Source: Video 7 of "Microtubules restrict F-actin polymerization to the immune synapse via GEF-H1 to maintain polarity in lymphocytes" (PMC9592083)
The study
The authors trap single mouse B lymphoma cells (IIA1.6) against antigen-coated oil droplets in a microfluidic chip, film them in 3D, and ask how the actin and microtubule cytoskeletons are coordinated as the cell forms an immune synapse, the contact site with the antigen.

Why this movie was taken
It is part of a test of the small GTPase RhoA, a regulator of actin. Cells express F-tractin-tdTomato, which labels F-actin, shown in inverted grey (darker means more signal). Left column, labelled Control: two cells with an empty vector (pRK5). Right column, labelled RhoA CA: two cells expressing constitutively active RhoA (RhoA L63). The blue circle outlines the droplet, coated with F(ab')2 anti-mouse IgG, which engages the B cell receptor. Spinning disk confocal stacks, probably shown as projections; clock in min:s, 00:00 to 30:00, about 30 s between images. Time zero is about cell arrival at the droplet. Scale bar probably 5 µm (as in the matching figure).

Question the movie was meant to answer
Does constitutively active RhoA change where F-actin is found in the cell, and the cell's shape over time, during contact with the droplet?

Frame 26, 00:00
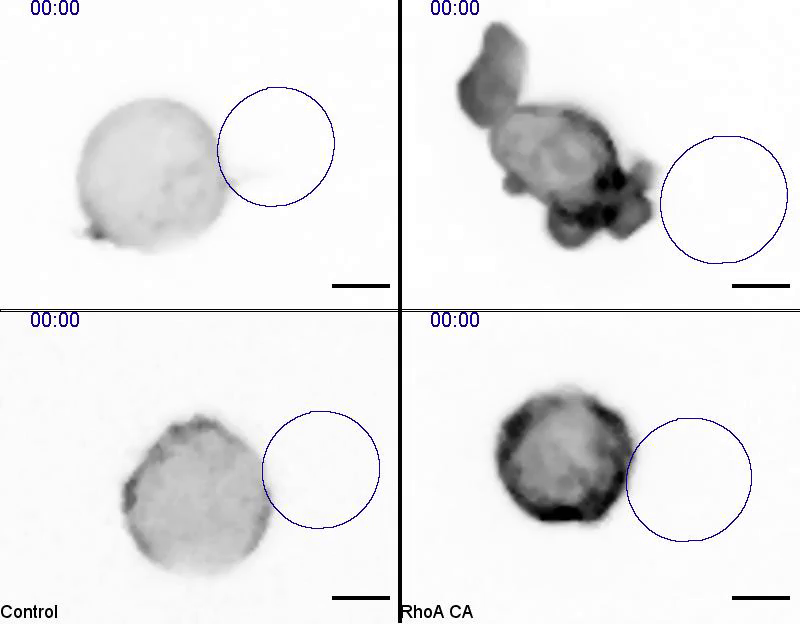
Each B lymphoma cell is meeting a droplet coated with antibody fragments that bind and cross-link its B cell receptors, imitating antigen on a surface. Receptor signalling normally triggers actin polymerisation at the contact, helping the cell spread and gather antigen, while the microtubule-organising centre turns toward the synapse. RhoA-GTP drives formins, which build filaments, and ROCK, which activates myosin II. The L63 mutant cannot efficiently hydrolyse GTP, so it stays on regardless of where the receptor is engaged. The experiment asks whether this disturbs the placement of actin and the cell's shape.

At arrival, neither control has built an obvious synaptic actin patch. Both are roundish with a thin cortex: one bears a small F-actin tuft away from the droplet, the other cortical patches mostly on its far side. The RhoA CA cells already differ. One has a thick, patchy cortex around its whole edge. The other is drawn out and lobed: dense F-actin sits at the bases of the lobes nearest the droplet, though a gap seems to remain, and a large rear lobe on the opposite side stains about 1.5 times as strongly as the body. This abnormality therefore probably precedes receptor engagement and suggests excess cortical contractility, with blebs pushed out by pressure. Reporter expression may differ between cells, so F-actin's distribution is safer evidence than overall signal.

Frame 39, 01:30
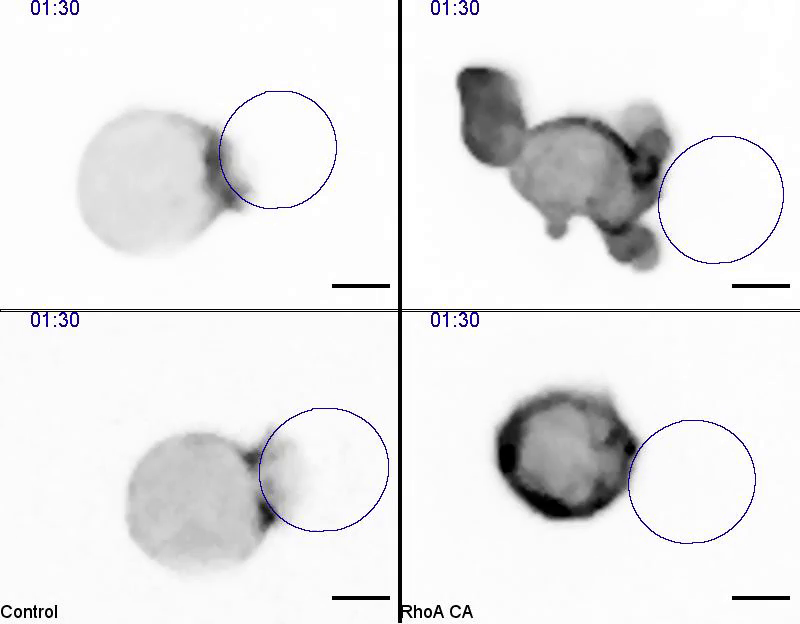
Both control B cells have polarised their F-actin to the antigen within 90 seconds. In the upper one, a dense patch forms at the contact by 00:30 as the tuft on the far side fades. The lower one starts as early: by 00:30 its far-side patches weaken and F-actin thickens along the contact, then by 01:30 it concentrates at the two contact edges, with faint signal reaching over the droplet. This looks like a spreading cup or ring of actin seen from the side. In B cells generally, Rac and Cdc42 act through WAVE and WASp to drive Arp2/3-branched actin, and Arp2/3 lies in the peripheral F-actin ring of spreading cells (PMC10705906), so the same machinery probably builds this one.

The RhoA CA cells have not polarised this way by 01:30. The round one keeps F-actin around its whole cortex, densest away from the droplet, with only a small focus near the contact. The lobed one now reaches the droplet while its lobes shift and pale bulges appear beyond actin-rich bases, as expected of pressure-driven blebs. Its rear lobe, facing away from antigen, stays denser than the body. Active RhoA everywhere probably sustains cortical actin and contractility that compete with the local signal.

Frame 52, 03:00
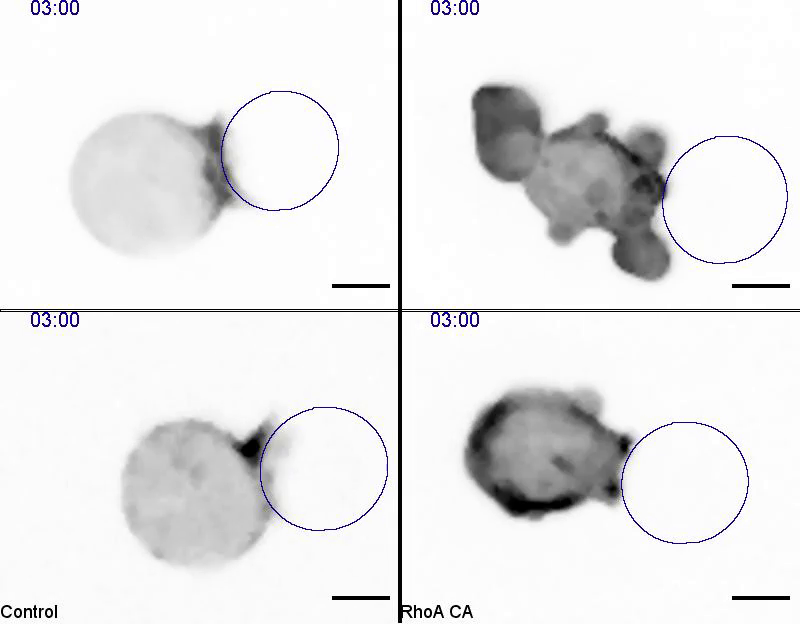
The round RhoA CA cell has now responded to antigen at the contact: foci appear there by 02:30, and by 03:00 a short neck reaches the droplet with F-actin at both its edges, resembling the lower control's earlier cup. The local response is thus delayed rather than absent. Its far cortex stays thick, however, and a pale bleb emerges from its flank, so the main defect may be failure to confine actin to the synapse. Continuously active RhoA probably maintains formin and myosin II activity all around the cortex.

The lobed cell shifts F-actin away from antigen. The dense foci at the front lobe bases largely disperse by 03:00, while the rear lobe darkens to nearly twice the body's signal by 02:30, densest at its far end. One front lobe enlarges as its dense base fades and a new bud forms on the upper side. This suggests cortical turnover and continued blebbing, though unbound reporter could fill the lobe too.

Both controls keep F-actin at the synapse and rounded, smooth bodies. The lower one's actin becomes lopsided, fading at one contact edge and building a pointed protrusion at the other, so the synaptic network is still remodelling.

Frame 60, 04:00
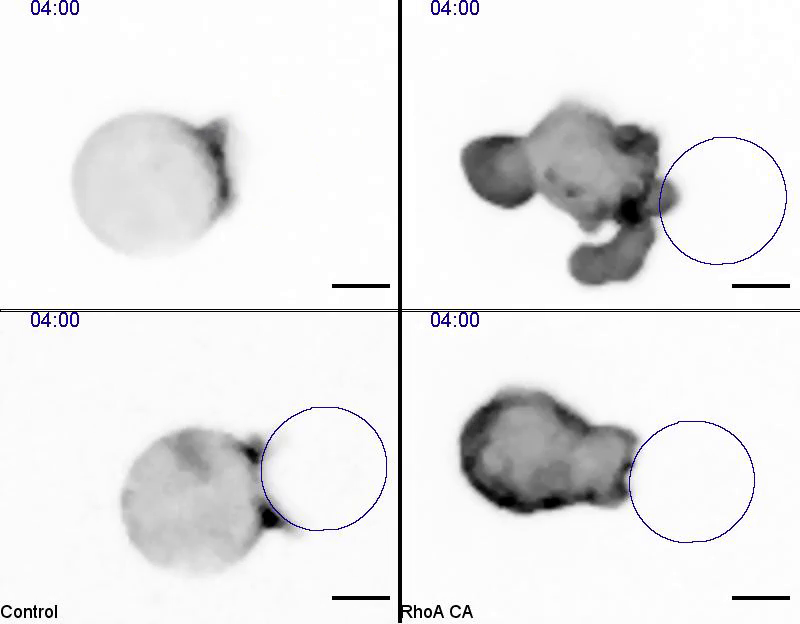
The control cells keep renewing most of their F-actin at the synapse. In the lower one, the depleted contact edge regains a small focus by 03:30 and a dense one by 04:00, while the opposite edge shrinks and its pointed protrusion is lost. The lopsidedness was therefore transient, as expected if patches of a peripheral actin ring grow and disassemble locally. A weaker patch also strengthens over this cell's body, away from the contact: in projection it could be cortex seen face-on or an internal pool. The upper control holds a continuous band at the contact, and both bodies stay round.

In the RhoA CA cells, shape and cortex remain unstable. The rounder cell's neck has widened into a blunt lobe against the droplet, with F-actin at its edges and a waist behind it. Contraction of the persistently thick rear cortex may push cytoplasm forward, though antigen-driven spreading could contribute. Its flank bleb is no longer visible.

The lobed cell pushes a pale bulge over the droplet by 03:30. Another front lobe lengthens and curls away, while dense F-actin gathers at its base, perhaps a myosin-driven constriction. Its F-actin-rich rear lobe swings round and looks shorter, as if retracting, though a tilt could foreshorten it.

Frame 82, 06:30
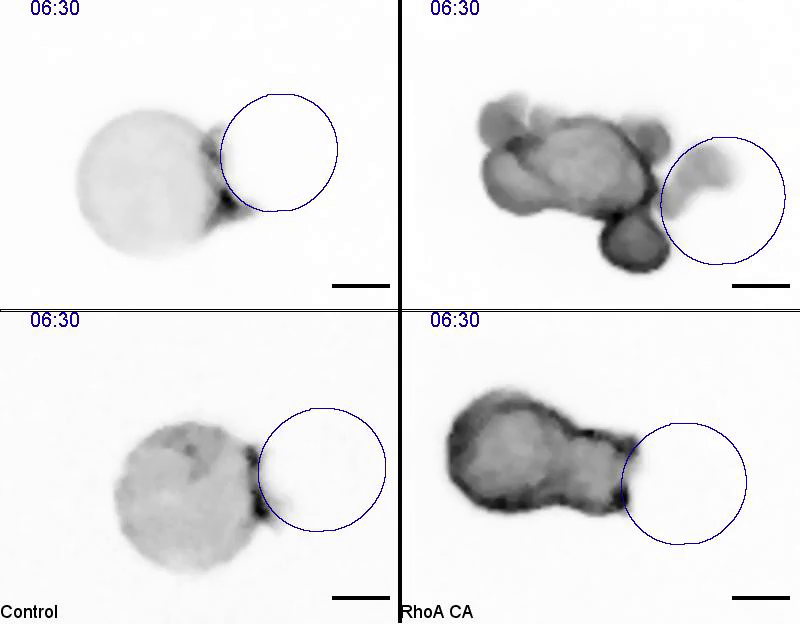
The lobed RhoA CA cell now completes what looks like one step of the bleb cycle: a lobe that had no distinct cortex is building one. The curled lobe shortens and rounds, and by 06:00 shows a dense F-actin rim, as expected when filaments reassemble beneath bleb membrane. Active RhoA probably promotes this through formins, with myosin II then available to contract it. Dense foci at the lobe bases meanwhile consolidate into a band along the droplet-facing side. The old rear lobe pales from nearly twice the body's signal to about the same level and its junction widens until it merges with the body by 06:30, while fresh pale blebs appear beside it. From 05:00 another pale, actin-poor lobe extends over the droplet; by 06:00 no link to the body is visible, though a thin neck could be missed. This looks more like bleb expansion than organised spreading.

The rounder RhoA CA cell holds its waisted shape, with F-actin at the contact edges and all along its cortex, so this elongation is sustained.

Both controls stay round while their synaptic actin keeps turning over. The upper one's band resolves into two edge patches, then favours one. The lower one's edge foci weaken and rebuild, while its patch over the body condenses into a dense spot at 05:30, then spreads and fades.

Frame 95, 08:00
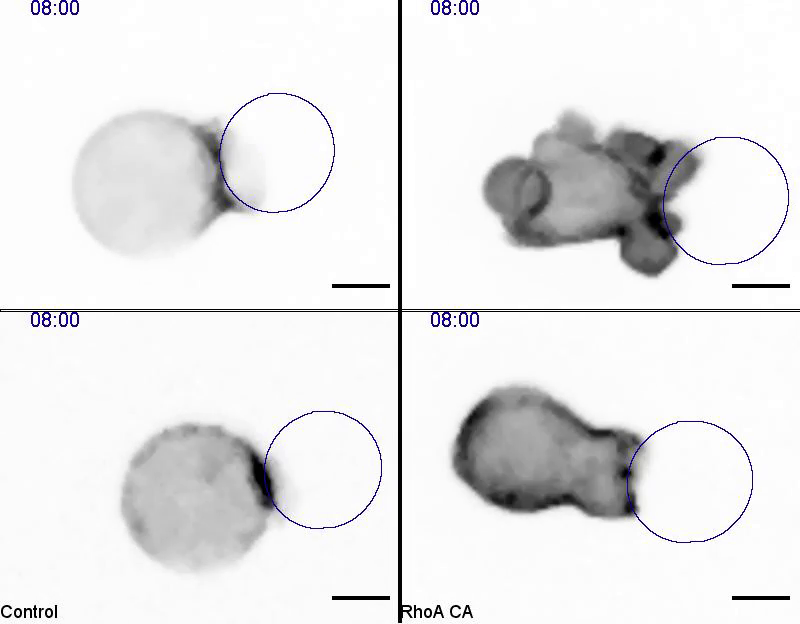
The lobed RhoA CA cell is now recovering blebs at both ends. By 07:00 the pale lobe over the droplet has shortened, stained more strongly and visibly rejoined the structures beside the body; by 08:00 it straddles the droplet's rim, with a dense F-actin focus at its junction with the neighbouring lobe. It was therefore probably never detached, and its link was missed at 06:00-06:30. Retraction after pale expansion fits bleb recovery, in which a new cortex assembles and its contraction pulls the bleb in (PMC3989058). At the rear, a pale bleb rounds up and darkens, and by 08:00 it overlaps the body with a rim around it. The front lobe that had built a rim loses much of it while dense foci flank its base and a small bud appears beside it by 07:30, so its cortex remains unstable.

The lower control instead concentrates F-actin at the synapse: its two foci give way to a dense band by 07:30. The upper control favours one contact edge at 07:00, bridges its edge patches, then extends a faint sheet over the droplet by 08:00, suggesting Arp2/3-driven spreading.

The rounder RhoA CA cell stays waisted, with F-actin at the contact and around its cortex.

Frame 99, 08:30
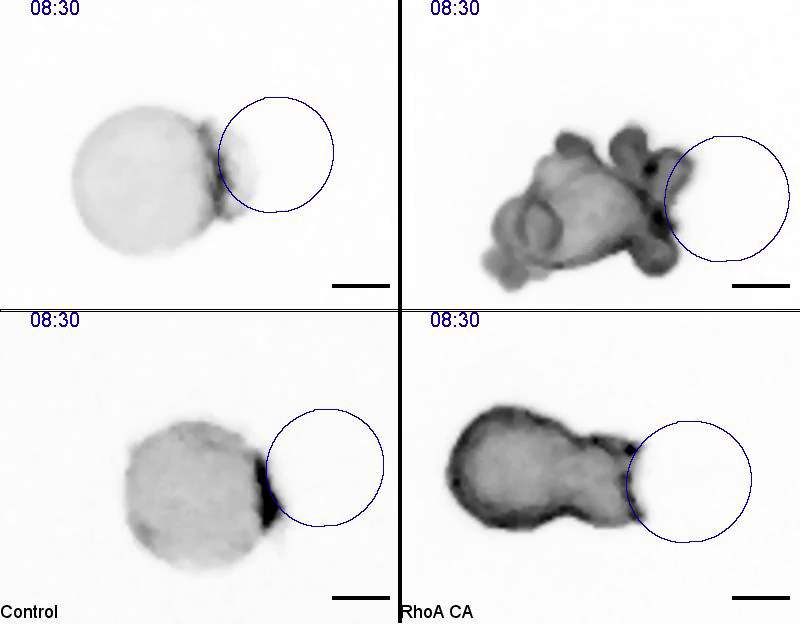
The lobed RhoA CA cell appears to rebuild cortex in some blebs while releasing others. Its pale bud on the upper flank becomes smaller and darker, as expected of a bleb regaining its cortex and contracting, although shrinkage alone could concentrate signal. At the rear, new pale bulges extend beside the older rimmed lobe, so pressure appears to be relieved at another weak point. The whole body also begins to swing around its contact with the droplet.

The rounder RhoA CA cell shows dense F-actin almost continuously around its rear, including a stretch of flank that was pale at 08:00. The body shifts about 1.3 µm sideways in the same 30 s, so a roll that brings denser cortex into profile explains this as well as rapid formin-driven refilling would. Either way, the rear is not freed of F-actin. Its waist persists and its contact actin redistributes, with a strong focus at one edge and a thinner line along the droplet.

Both controls keep F-actin focused at the synapse: the upper one's edge patches join into a band behind its faint sheet, and the lower one's dense band persists.

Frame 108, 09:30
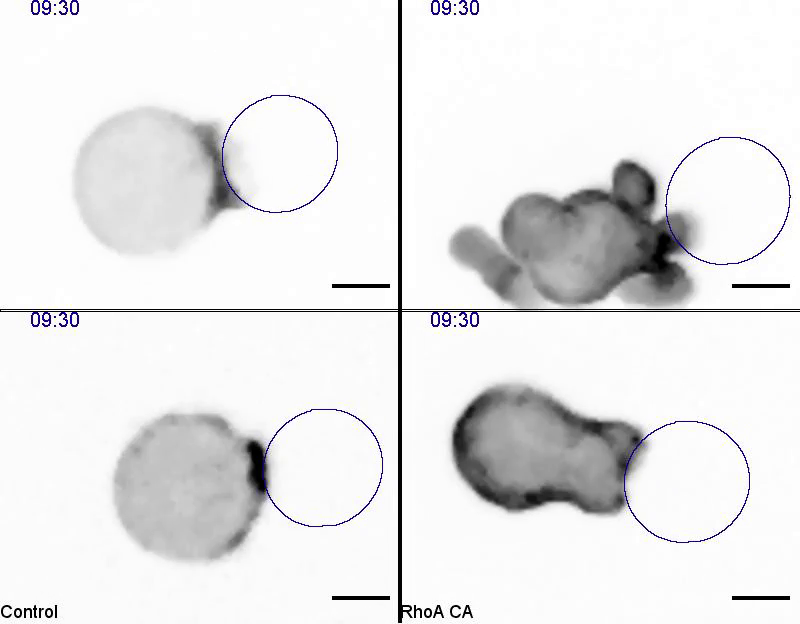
The lobed RhoA CA cell keeps cycling its cortex, now gathering F-actin into a tight node where the body tapers toward the droplet. By 09:00 the body has swung further around this front, the upper-flank bud is no longer distinct and the lobe at the droplet is paler, while a neighbouring front lobe carries a dense F-actin rim. The lower front lobe is densely stained at 09:00, yet by 09:30 a pale bulge extends beyond that actin, as if membrane had separated from or broken through an older cortex. At the rear, one bulge swells and broadens its junction with the body, while a pale lobe elongates with a darker band across it, perhaps a remnant of earlier cortex. Myosin-driven pressure probably powers this, though rotation may reveal some lobes and hide others.

The rounder RhoA CA cell stays waisted but loses F-actin along the contact. It swings back to its earlier position and the same stretch of flank cortex looks thin again, which favours a change of orientation over true refilling and loss.

In the controls, the upper band broadens toward both contact edges. The lower one's compact band shifts toward one edge, with only weak F-actin along the adjacent flank.

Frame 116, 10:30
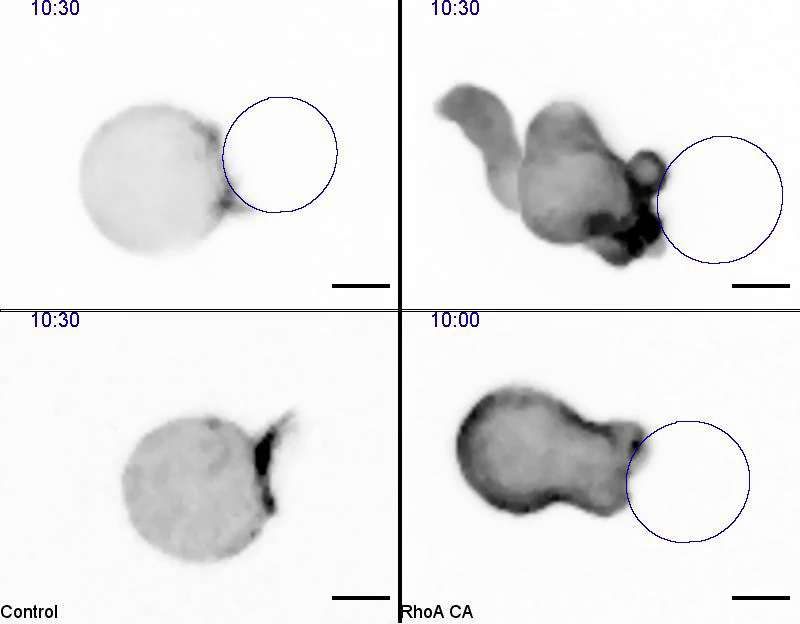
The lobed RhoA CA cell is compacting its front lobes into dense F-actin while its rear stays inflated. The pale bulge beyond the lower front lobe gains an actin-rich rim by 10:00; by 10:30 the front lobes have drawn together around a much larger F-actin mass beside the droplet. Bleb cortices probably reassembled and myosin II pulled them in, though overlap in projection could add density. This F-actin accumulation is now strongly biased toward antigen, but stays irregular, with a small pale bleb beside it. The cell also swings around its front, while the long rear lobe loses its dark band and curves without a distinct cortex.

In the lower control, F-actin shifts along the contact by 10:00, then forms a dense band with a pointed protrusion by 10:30. The droplet outline is missing, but the protrusion follows its previous curve, suggesting spreading along antigen. The upper control's band shrinks to weak edge patches and its sheet recedes.

The rounder RhoA CA cell changes little by 10:00; its clock then stalls, so 10:30 adds no evidence.

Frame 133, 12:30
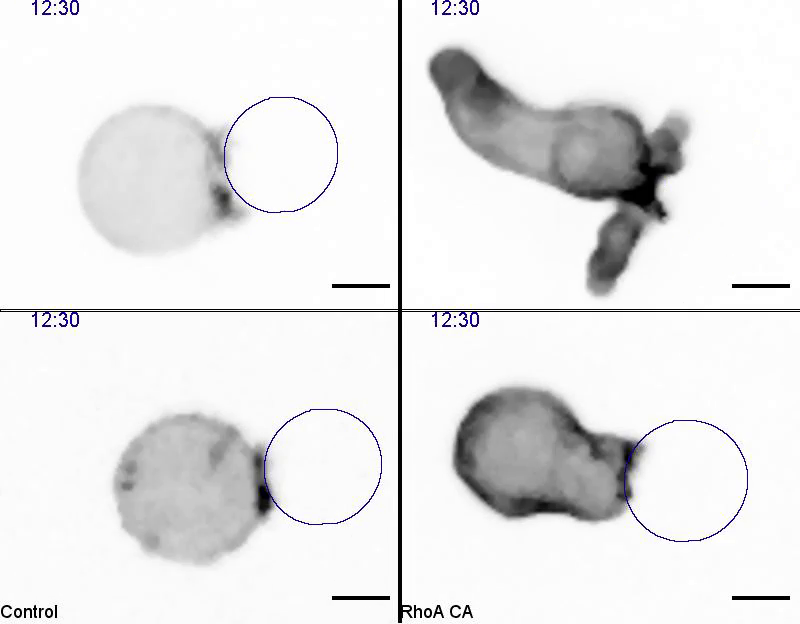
The lobed RhoA CA cell is relieving pressure at both ends while F-actin stays massed in a node at its front. By 11:30 the boundary between body and long rear lobe has gone, and the junction widens into a broad trunk, so cytoplasm probably flows rearward through a lost constriction, although rotation could help expose it. The rear tip runs out of view from 11:00 to 12:00; when the whole tip is visible again at 12:30 it is dense and blunt, as if rebuilding cortex, and the cell still spans about 23 µm from node to tip. A round contour left in the body could be older cortex or the nucleus.

At the front, a pale bleb runs over the droplet by 11:30, then shrinks into a dense bud by 12:00. The lower lobe builds an F-actin ring with a pale cap beyond it, then lengthens, consistent with a new bleb growing from a recovered one.

The rounder RhoA CA cell regains F-actin along the contact by 12:30 while keeping its waist and thick rear cortex. Both controls stay round with synaptic F-actin still remodelling; the lower one loses its protrusion by 11:30 and later shows faint far-side patches, so its confinement of actin is strong but not absolute.

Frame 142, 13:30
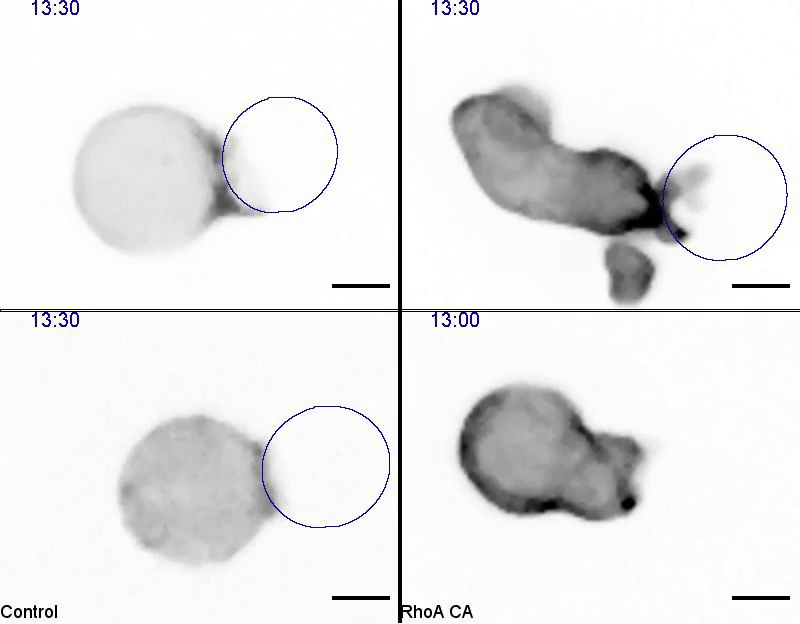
The lobed RhoA CA cell is shortening and thickening as its front node keeps a dense, probably contractile F-actin cap. The trunk broadens, and the round contour inside the body fades by 13:30; this fits an older cortex disassembling better than a nucleus, though rotation could also hide it. The rear tip carries a dense cap at 13:00, then a thinner rim with a pale bleb beside it, so its rebuilt cortex has already yielded. At the front, a dense bud lengthens, then pale forked lobes lie over the droplet. The lower lobe breaks into two parts at 13:00 and shows no link at 13:30; a thin tether, as suspected earlier, or true fragmentation are both possible.

The rounder RhoA CA cell condenses contact F-actin into one edge focus by 13:00, then its clock stalls.

The upper control extends F-actin along the droplet as a pointed protrusion, then a faint sheet. The lower one's synaptic foci and far-side patches both fade, while its body stays round.

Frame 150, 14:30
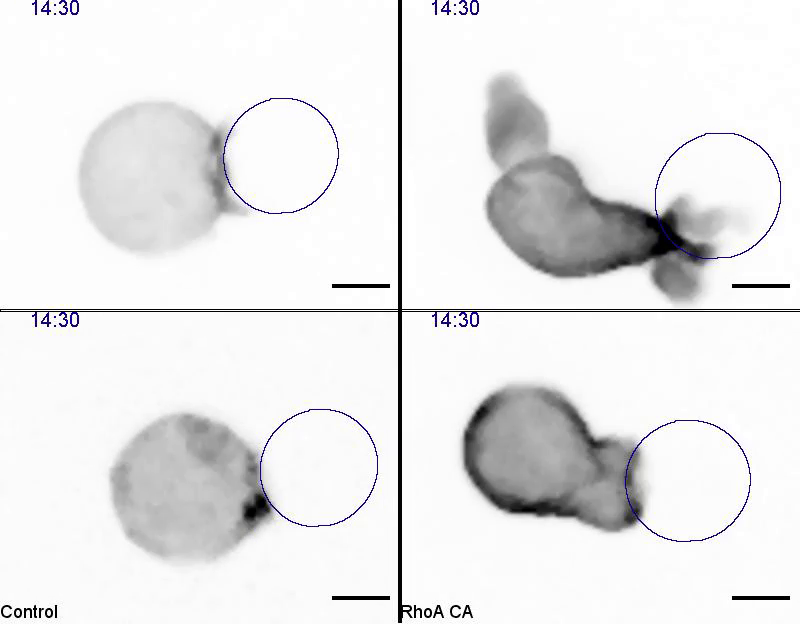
The lobed RhoA CA cell is venting pressure through a new rear bleb while F-actin stays massed in its front node. The pale bulge beside its rear cap expands into a round bleb by 14:00 and elongates by 14:30. A faint F-actin arc marks its base, probably the older cortex that the membrane left behind, and the bleb has no distinct rim yet. Meanwhile the body tapers more sharply into the node, suggesting that myosin II contraction there helps drive cytoplasm rearward. The lower lobe abuts the body at 14:00 with a dense partial rim, then sits against the node without it, so a missed tether now seems likelier than fragmentation, though overlap could mimic contact.

The rounder RhoA CA cell disperses its edge focus into several contact foci, then a weak line along the droplet, while its waist and thick rear cortex persist.

The lower control restores a dense synaptic focus at one edge, so its loss of polarity was transient. The upper one first strengthens its synaptic actin, with a dense edge focus at 14:00, then within 30 s about half of the accumulated signal is gone, leaving small contact foci. Synaptic F-actin can therefore be built and dismantled within a minute.

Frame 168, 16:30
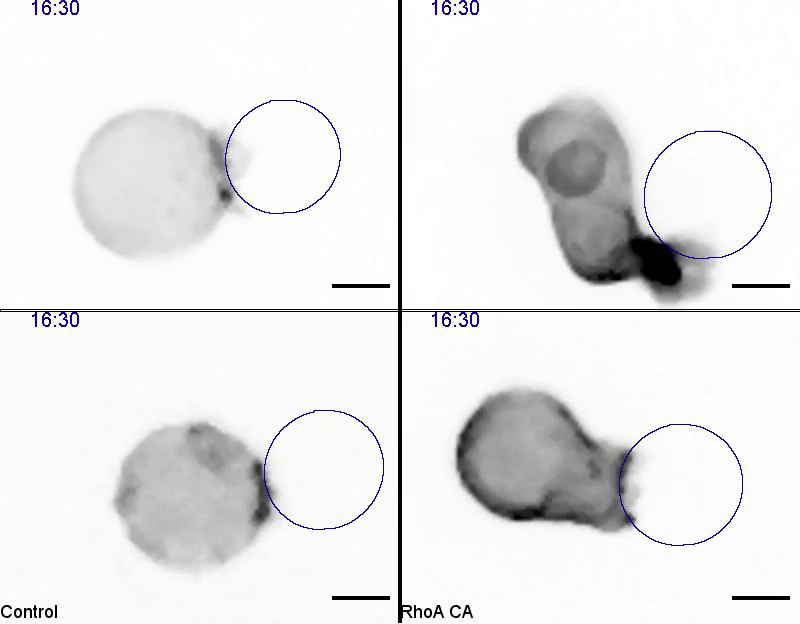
The lobed RhoA CA cell appears to shift volume into its rear while its F-actin condenses into a plug at the front. The rear bleb lengthens by 15:00, then the F-actin arc at its base fades and its junction widens into a trunk by 15:30-16:00. The front body narrows as the trunk swells and shortens, so myosin II contraction near the node probably squeezes cytoplasm through the weakened older cortex. The cell's projected area also falls by about a sixth from 15:00 to 16:30, so part of the shortening may be the trunk tilting out of the image plane. A dense disc appears within the trunk at 16:30; a lobe overlapping in projection or seen end-on fits better than a nucleus, which should exclude an F-actin probe. Over the droplet, a small dense bud draws back toward the node from 15:00 to 16:00, another apparent bleb retraction, and the lower lobe is mostly lost against the enlarged node.

The rounder RhoA CA cell, last renewed at 15:00, has F-actin spread along the contact in several foci by 16:30, with waist and rear cortex retained.

Both controls stay round: the upper one's band forms by 15:30, then weakens into patches, while the lower one's edge focus spreads along the synapse by 16:30.

